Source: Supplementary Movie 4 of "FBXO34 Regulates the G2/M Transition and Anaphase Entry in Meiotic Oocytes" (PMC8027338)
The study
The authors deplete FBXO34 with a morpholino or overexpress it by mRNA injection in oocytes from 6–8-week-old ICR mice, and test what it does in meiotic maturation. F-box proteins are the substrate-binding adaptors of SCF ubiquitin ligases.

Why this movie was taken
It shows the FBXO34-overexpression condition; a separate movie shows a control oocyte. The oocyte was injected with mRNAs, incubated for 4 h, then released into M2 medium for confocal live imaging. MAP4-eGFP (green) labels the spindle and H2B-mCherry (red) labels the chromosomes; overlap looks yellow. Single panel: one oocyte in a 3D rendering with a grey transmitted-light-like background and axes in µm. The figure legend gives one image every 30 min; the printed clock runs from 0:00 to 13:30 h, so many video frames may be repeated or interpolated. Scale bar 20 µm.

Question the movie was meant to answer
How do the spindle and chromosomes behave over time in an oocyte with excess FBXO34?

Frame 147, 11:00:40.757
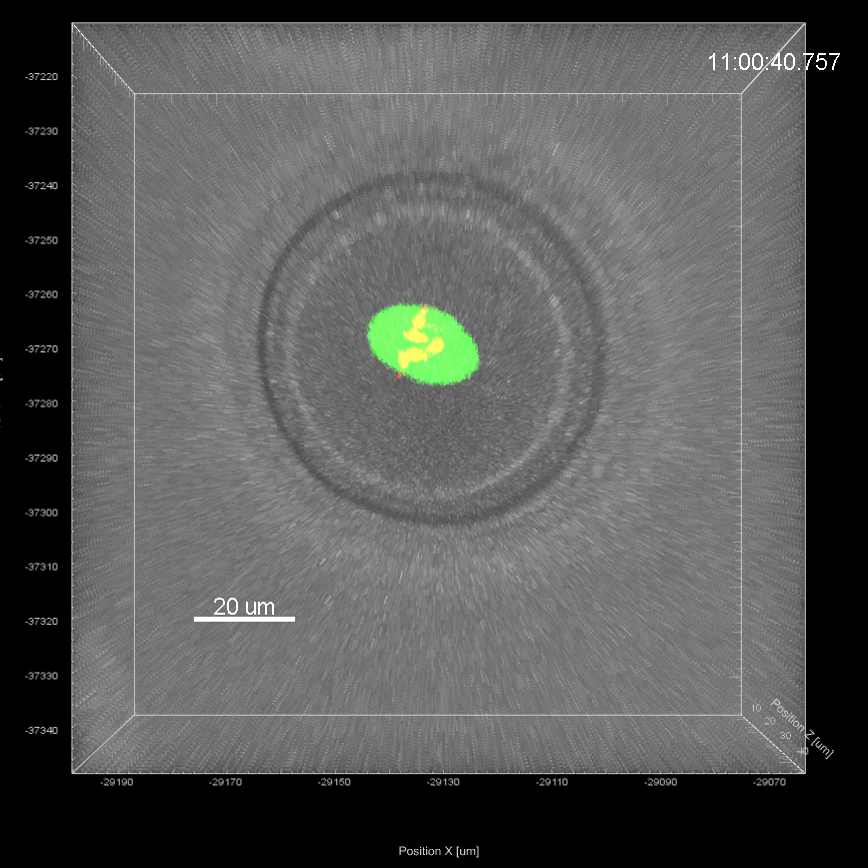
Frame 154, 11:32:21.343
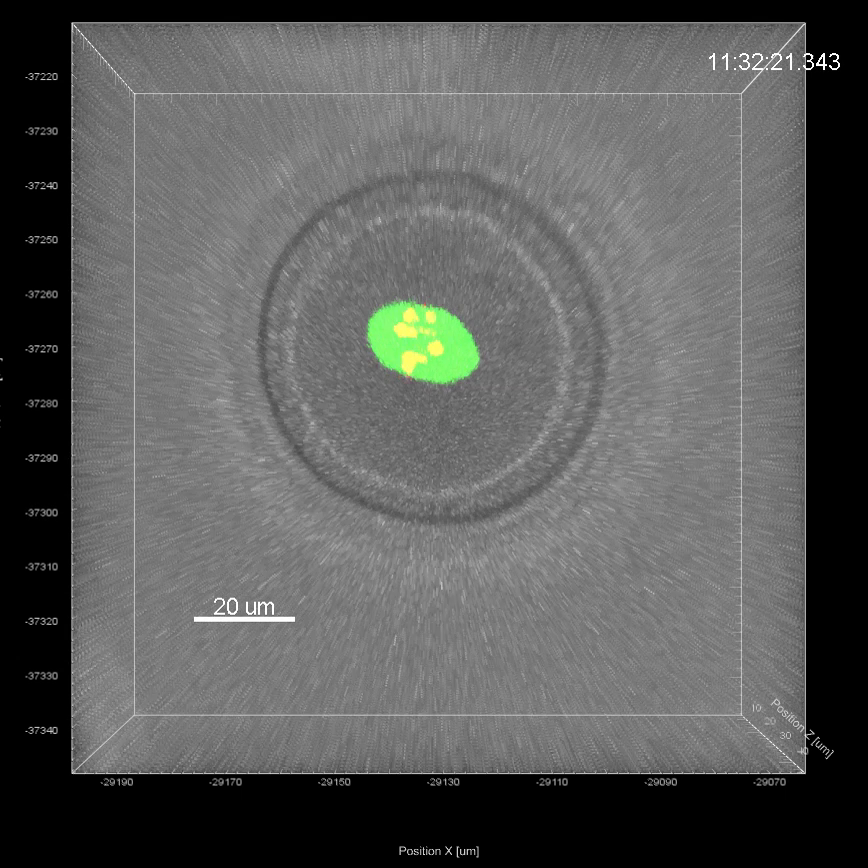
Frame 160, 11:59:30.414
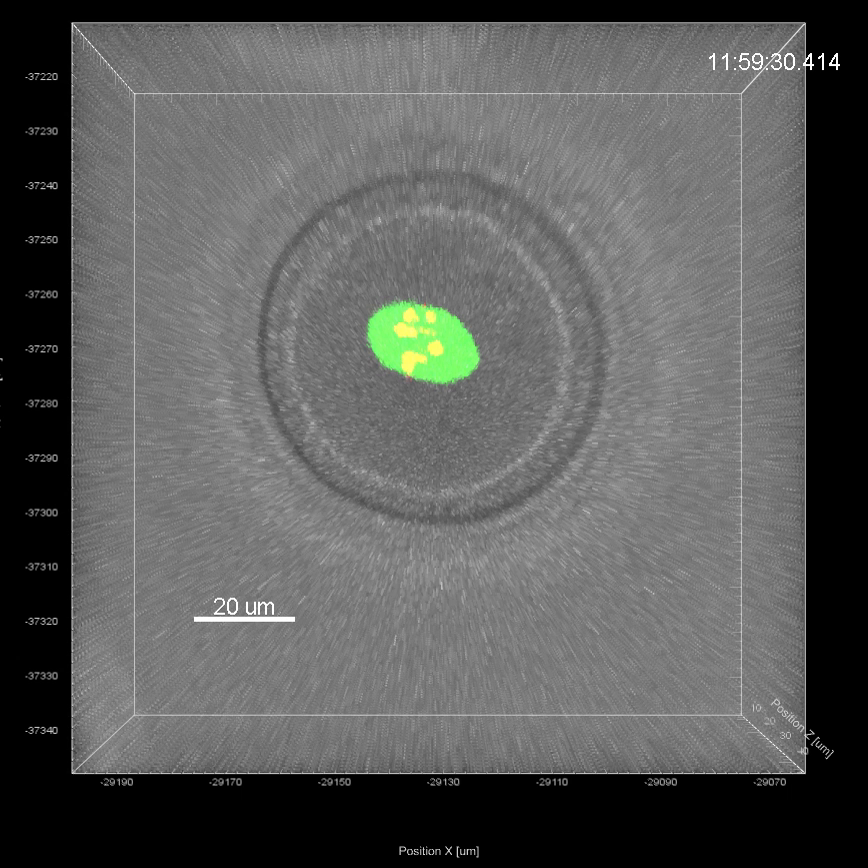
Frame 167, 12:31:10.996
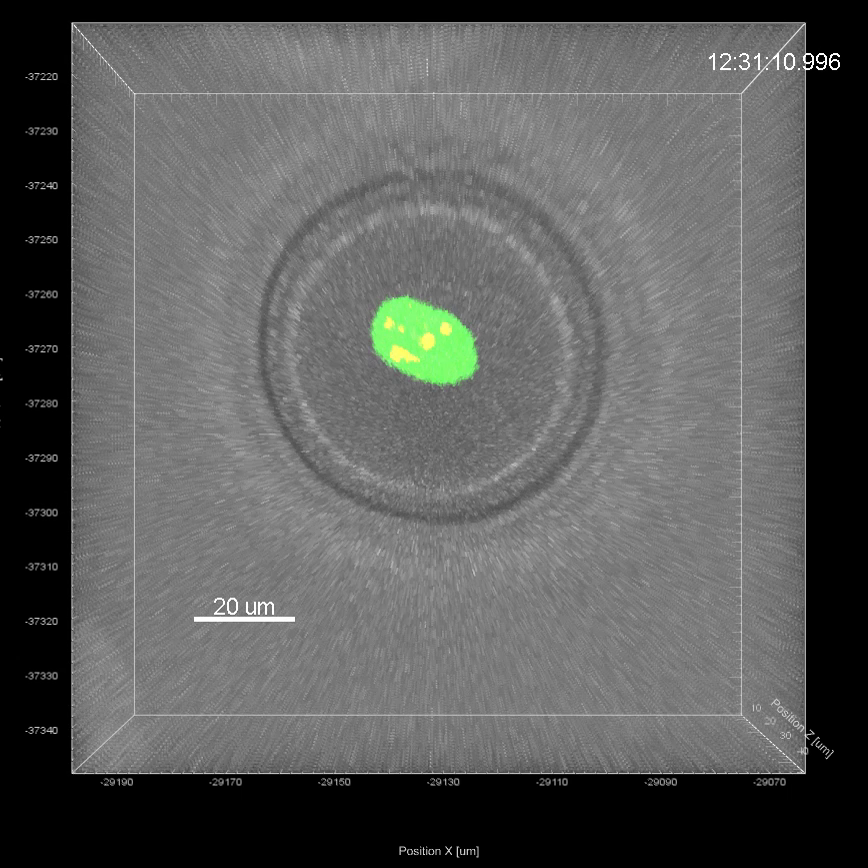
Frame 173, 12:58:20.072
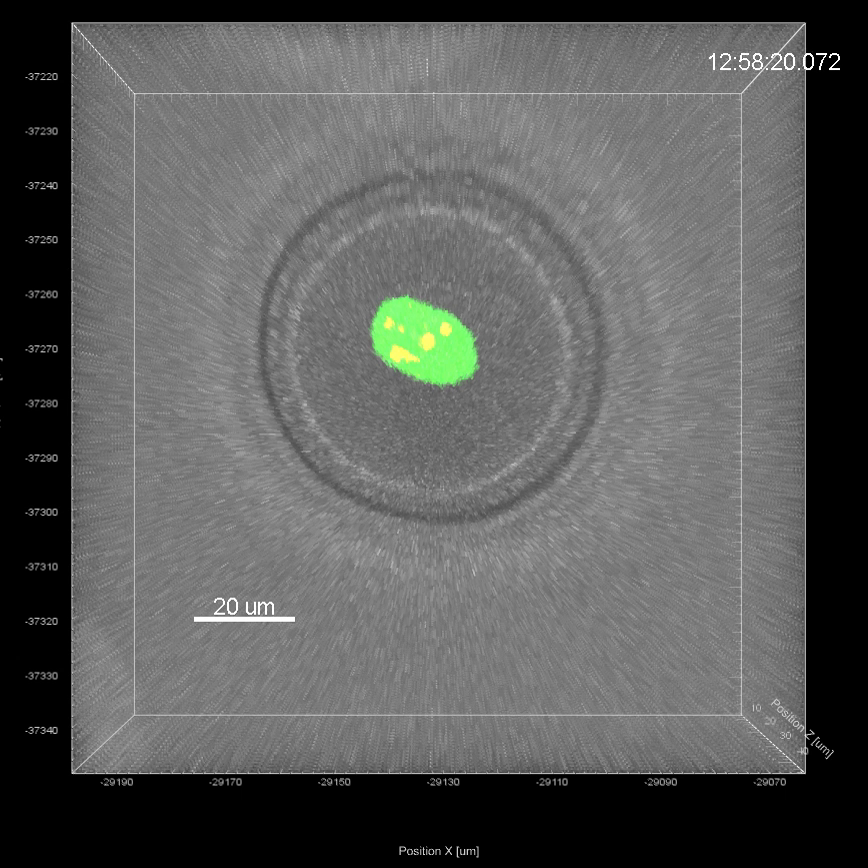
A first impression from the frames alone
Chromosomes reach a near-plate and then scatter along an intact bipolar spindle, with no anaphase. Frames: chromatin is tightest along the spindle axis at about 11:00 (roughly 7 µm). It spreads to about 9-10 µm at 11:32 and about 12-13 µm by 12:31-13:30. The spindle stays about 22-23 µm long and no two-set separation or polar body appears. A simple checkpoint arrest would be expected to hold chromosomes at or near the plate, so losing alignment after nearly gaining it needs its own explanation. Inference: excess FBXO34 may weaken maintenance of kinetochore-microtubule attachment, for example through an Aurora kinase, phosphatase or kinetochore substrate, rather than congression itself. Spindle tilt in depth, 30-min sampling, imaging stress and MAP4 overexpression are alternatives.

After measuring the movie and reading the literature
Chromosomes drift apart late in a stalled egg
In the one filmed mouse egg given excess FBXO34 and stuck in its first division, the chromosomes never lined up cleanly, came closest at about 10.5-11 hours, and then appeared to spread again, though no wider than they had been a few hours earlier.

What counts against the finding comes first. In the single overexpressing oocyte filmed (1 of 1), the late chromosome spread is not wider than before the chromosomes gathered: 9.2-12.1 um at 11:30-13:30 against 7.8-13.8 um at 7:00-10:00 (p = 0.20-0.43 across three thresholds). The first reader measured from the tightest moment, which exaggerates any later rise. No control held equally long in MI exists here, and no 3D data.

What is seen: about 28 real stacks. Chromatin covers 7.2-7.4 um of the spindle axis at 10:30-11:00 and more in each of the five later stacks, while the projected spindle stays about 22-23 um long and no two groups separate. More chromatin lies over 4 um from the equator late than at 7:00-10:00 (p = 0.018 at each threshold; successive stacks are not independent). Some of this is a shift to one side; around chromatin's own centre the difference is weaker (p = 0.018-0.073). The one usable control keeps about 6 um or less through metaphase II.

The plate was never complete: at 10:00 one object lay 8.8 um off, and gathering was late compared with the control. "Maintenance fails, congression is normal" therefore does not follow. I read this as prolonged arrest with fluctuating, incomplete alignment. The paper's Bub3 signal at 9.5 h means the checkpoint is unsatisfied, so a perfect plate is not the expected baseline. Unstable attachment is inference; any kinase or substrate is untested, and FBXO34-MYC at MI is seen at the cortex, not on chromosomes.

Tilt explains the 11:30 stack tolerably (P about 0.1) and the 12:30 stack badly (P below 0.01), within a simple model. Fading chromatin and axis-parallel tails show depth effects are present. Imaging stress remains open: fixed oocytes at 12 h mostly have plates, 1 of 3 with an outlier.

The paper reports the arrest but calls it a "standstill", and its figure ends at about movie 11:30 by my matching. The nearest known case is PLK1 inhibition, with MI arrest and dispersal after near-alignment, and stable alignment when inhibition comes late. Bub3 overexpression gives MI block with misaligned homologues, and scattering after extended arrest is known in mitosis. What remains new is one oocyte's unstable alignment under excess FBXO34.

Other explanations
1. A plate or ring seen obliquely after tilt in depth (about 20% as main cause, a likely contributor). For: 15-20 degrees of tilt barely shortens the spindle; under that length limit tilt alone explains the 11:30 extent with P about 0.09-0.14, and the strict-threshold 13:30 extent with P = 0.16; the in-plane axis also turns from 160 to 145 degrees; chromatin fades and tails run along the axis. Against: at 12:30 P is 0.002-0.006 at all three thresholds, and at 13:00 0.01-0.05. The model assumes an ellipsoidal spindle with all chromatin visible, and some is not, so tilt is bounded, not excluded.

2. Phototoxicity, long imaging or MAP4 overexpression (about 25% as a cause of true loss, overlapping the main reading). For: the fixed, unimaged oocytes at 12 h are mostly aligned. Against: the control carrying the same markers, imaged for 14.5 h, keeps a tight MII group, with exposure possibly different and n = 1.

3. Cohesion fatigue or bivalent stretching (about 8%). For: axis-parallel streaks after 11:30. Against: homologues unseparated in Fig 5B at 9.5 h, which is before the spreading; streaks cannot be told from depth projection.

4. Failure of maintenance with normal congression, as first proposed (about 8%). Against: this oocyte never falls below about 7 um and gets there at about 9-9.5 h after breakdown, whereas the control is near 6.4 um by 6.5 h; late extents do not exceed the pre-alignment ones.

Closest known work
Nearest: PMC4319955 (passages opened). PLK1 inhibition in mouse oocytes, same MAP4/H2B imaging. Same: bipolar spindle, MI arrest, checkpoint on, chromosomes moving poleward after first being near the equator (mean distance 3.1 to 5.2 um). Different: dispersal within 2 h of the prometaphase belt, many oocytes, 3D tracking. Inhibition at late metaphase I gave arrest with alignment stably kept, so arrest alone need not scatter chromosomes. Controls oscillate within 8 um.

PMC2765619 (passages opened): Bub3 overexpression blocks MI-anaphase with misaligned homologues and poor kinetochore fibres; passages read describe fixed cells.
PMC3149067 (passages opened): chromosome scattering after extended metaphase arrest, in mitotic cells.
PMC11442388 (passages opened): loss of alignment in metaphase II after haspin or Aurora B/C inhibition.
PMC4507009 (passages opened): bivalent hyperstretching and separation in aged oocytes.
PMC5171826 (passages opened): Kif2a depletion, MI arrest, scattered chromosomes, Bub3 retained.
PMC2082075 (passages opened): Mad2 overexpression in oocytes; the passages give arrest and aneuploidy, nothing on late scatter.

What is left as new: only that an FBXO34-overexpressing MI-arrested oocyte (n = 1) shows unstable alignment that its paper calls a standstill.

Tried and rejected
Comparison only with the chosen minimum: replaced by a comparison with 7:00-10:00, which came out against a wider late spread (extent p = 0.20-0.43) and for a higher off-equator fraction (p = 0.018). Repeated frames as evidence: about 28 stacks only. Threshold artefact: off-equator fraction robust, extent not. Anaphase: the same measure catches control anaphase as 24-28 um; nothing like it here. Control MII values in a check were contaminated by the polar body and redone without it. Second control oocyte cropped. Tilt modelled, bounded but not excluded.

